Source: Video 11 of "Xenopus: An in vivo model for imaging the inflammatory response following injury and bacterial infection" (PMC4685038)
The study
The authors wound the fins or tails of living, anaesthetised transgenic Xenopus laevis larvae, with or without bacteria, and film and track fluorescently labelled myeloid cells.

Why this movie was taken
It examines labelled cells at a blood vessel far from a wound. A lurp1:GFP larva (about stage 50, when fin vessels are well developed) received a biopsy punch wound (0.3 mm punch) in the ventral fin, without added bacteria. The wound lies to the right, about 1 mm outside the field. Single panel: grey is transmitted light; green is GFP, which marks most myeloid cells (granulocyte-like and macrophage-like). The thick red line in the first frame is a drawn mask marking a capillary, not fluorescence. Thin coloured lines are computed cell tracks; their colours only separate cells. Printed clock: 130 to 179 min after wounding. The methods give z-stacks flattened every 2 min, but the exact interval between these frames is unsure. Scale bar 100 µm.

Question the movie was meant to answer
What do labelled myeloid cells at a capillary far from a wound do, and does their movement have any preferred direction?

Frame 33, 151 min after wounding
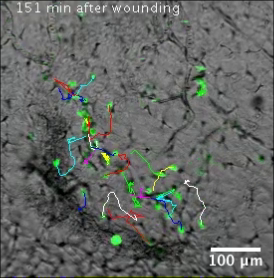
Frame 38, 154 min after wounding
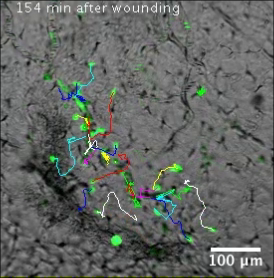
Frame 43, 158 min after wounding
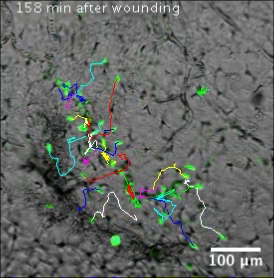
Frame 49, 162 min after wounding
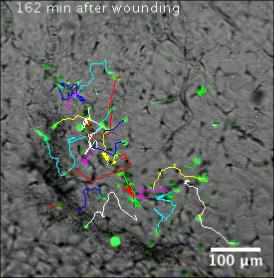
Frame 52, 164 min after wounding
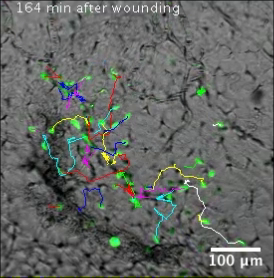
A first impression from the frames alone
A second myeloid cell retraces the route of an earlier one, about 11 min behind it. Seen: one cell crawls obliquely wound-ward below the bend (about 151-164 min). A separate cell, visible at the same time at 162-164 min, then appears on that drawn path and follows almost the same curve to about the same place by 176 min. I estimate roughly 100 µm of shared route, with the follower passing matching points 11-12 min later. A weaker example lies inside the bend, where a cell leaving at about 170 min has curved onto a path used by an earlier cell at about 146-149 min by the end. Inference: cells may share a physical track such as a matrix fibre, a mesenchymal process or a tunnel in the matrix, or a trail left by the leader. A shared trail would make runs non-independent, so the modest wound-ward count could be inflated by a few used routes.

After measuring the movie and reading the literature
Two wound-bound immune cells share one corridor
One immune cell crossing a tadpole's fin was followed about 12 minutes later by a second along the same 100-micrometre corridor, but in this single pair the second cell did not copy the first one's bends, so two cells heading the same way explains it better than a retraced track.

Do later myeloid cells retrace the route of earlier ones on their way from a capillary to a wound? The claim rests on one pair among 36 tracks. The deciding tests (depth, matrix imaging, ablating the leader) cannot be run on these flattened movies.

The pair is real. Both cells are visible at once around 161-165 min, and I re-tracked them without the drawn lines. The follower covers 108 µm net, on average 5 µm and at most 10-13 µm from the leader's path, 11.6 min behind. Tissue drift does not create this.

It does not, however, retrace the leader's curve. The paths weave across one another, and their sideways deviations do not correlate (r about -0.2 to -0.3); a follower planted on the leader's path with 3 µm noise gives a median of 0.72. A straight line from the follower's start to its end fits the leader equally well, and 17 of 37 segments of other cells, turned to the same heading, lie as close. The cells share a place and a direction, and that direction is the commonest in Fig. 7F. The follower seems to enter from the side: it appears faint beside the leader's path and brightens, as though coming into focus (the focus reading is inference).

The second example fails: that cell only approaches the older yellow path, to 9 µm, when the movie ends.

Some measurements go against a chance reading. When tracks are displaced by 20-60 µm, so long a shared stretch is rare (p 0.015 or less; 0.035-0.125 for the count above 80 µm), no unrotated segment matched (0 of 37), and mirroring the follower fits worse. But the statistic was chosen after seeing the pair, and shorter shared stretches are no commoner than chance here or in the near-capillary movie mmc12, nor clearly in mmc10. In mmc14 sharing is most enriched at the muscle edge, vessel and wound margin, with a weak short-stretch excess in open matrix (25 vs 16, p 0.03). I ran no planted control for these population tests.

The source paper plots both tracks, intertwined, in Fig. 7C; the passages I found do not discuss them. A review says neutrophils take paths of least resistance, not predetermined tissue paths.

I conclude: co-directional travel with chance overlap, about 65%; a loose anatomical corridor, about 28%; a narrow retraced track or trail, about 5%; artefact, about 2%. One pair gives no ground for discounting the wound-ward bias.

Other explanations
1. A broad shared corridor (gap between mesenchymal cells or tissue layers, 10-20 µm wide), about 28%. For: the overlap is longer than shuffles usually give; in mmc14 sharing is enriched along the muscle edge, vessel and wound margin and slightly in open matrix, so anatomy may channel these cells. Against: no fibre or cell process seen under the route in transmitted light (by eye); no clear excess in mmc12 or mmc10. Not excluded.
2. A narrow track, fibre, tunnel or deposited trail retraced closely, about 5%. For: same long overlap. Against: uncorrelated, partly opposite bends, separations up to 10-13 µm, apparent side entry. The shape test weakens if tracking noise were as high as 6 µm.
3. Tracker or display artefact, about 2%. Against: both cells are separately visible in raw green at once and were re-tracked without the drawn lines; drift correction barely changes the separation. Different depth in the flattened stack cannot be excluded; it would favour chance.

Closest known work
Nearest: PMC4685038 (opened), which plots the two tracks in Fig. 7C but, in the passages read, does not discuss them. What is left as new is only the measurement of one pair: overlap, lag, and no shape copying.
PMC12140350 (opened): pioneer neutrophils deform a liquid interface in microchannels and trailing cells then move faster; same idea of a leader opening space, but in vitro, in a set channel and about speed.
PMC12889812 (opened): zebrafish preprint, neutrophils part epithelial cells and pass open junctions faster; its pioneer/follower part is in vitro. No retraced routes in the passages read.
PMC9038224 (opened, review): neutrophils do not follow predetermined tissue paths but take paths of least resistance such as pores and channel-like gaps; attractant relay can make later cells follow pioneers. Compatible with either chance or a loose corridor here.
PMC6456621 (search abstract only): preferred exit 'hotspots' in the vessel wall.
Chemokine trails left by neutrophils: searched, no paper found; known to me only from memory.

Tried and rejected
Rotation null: only 0 and +5 degrees match, 2 of 72, but this mostly tests direction. Mirror about the chord: 8.7 vs 5.3 µm, mildly against my reading. Unrotated segments: 0 of 37 match, but only 11 (from 4 tracks) had a similar heading. mmc12 pair (60 µm, tracks 13 and 20) near the vessel, within chance. Red-behind-blue pair in this movie (38-65 µm, lag about 20 min): within the null range. mmc9 tracking failed (4 tracks). mmc14 whole-field excess is stronger at anatomical edges but not wholly absent in open matrix. Pixel scales of mmc10 and mmc14 are not given, so thresholds there are in pixels. A planted-follower control was run for the shape test, not for the population shuffle, so the null population results count for less.

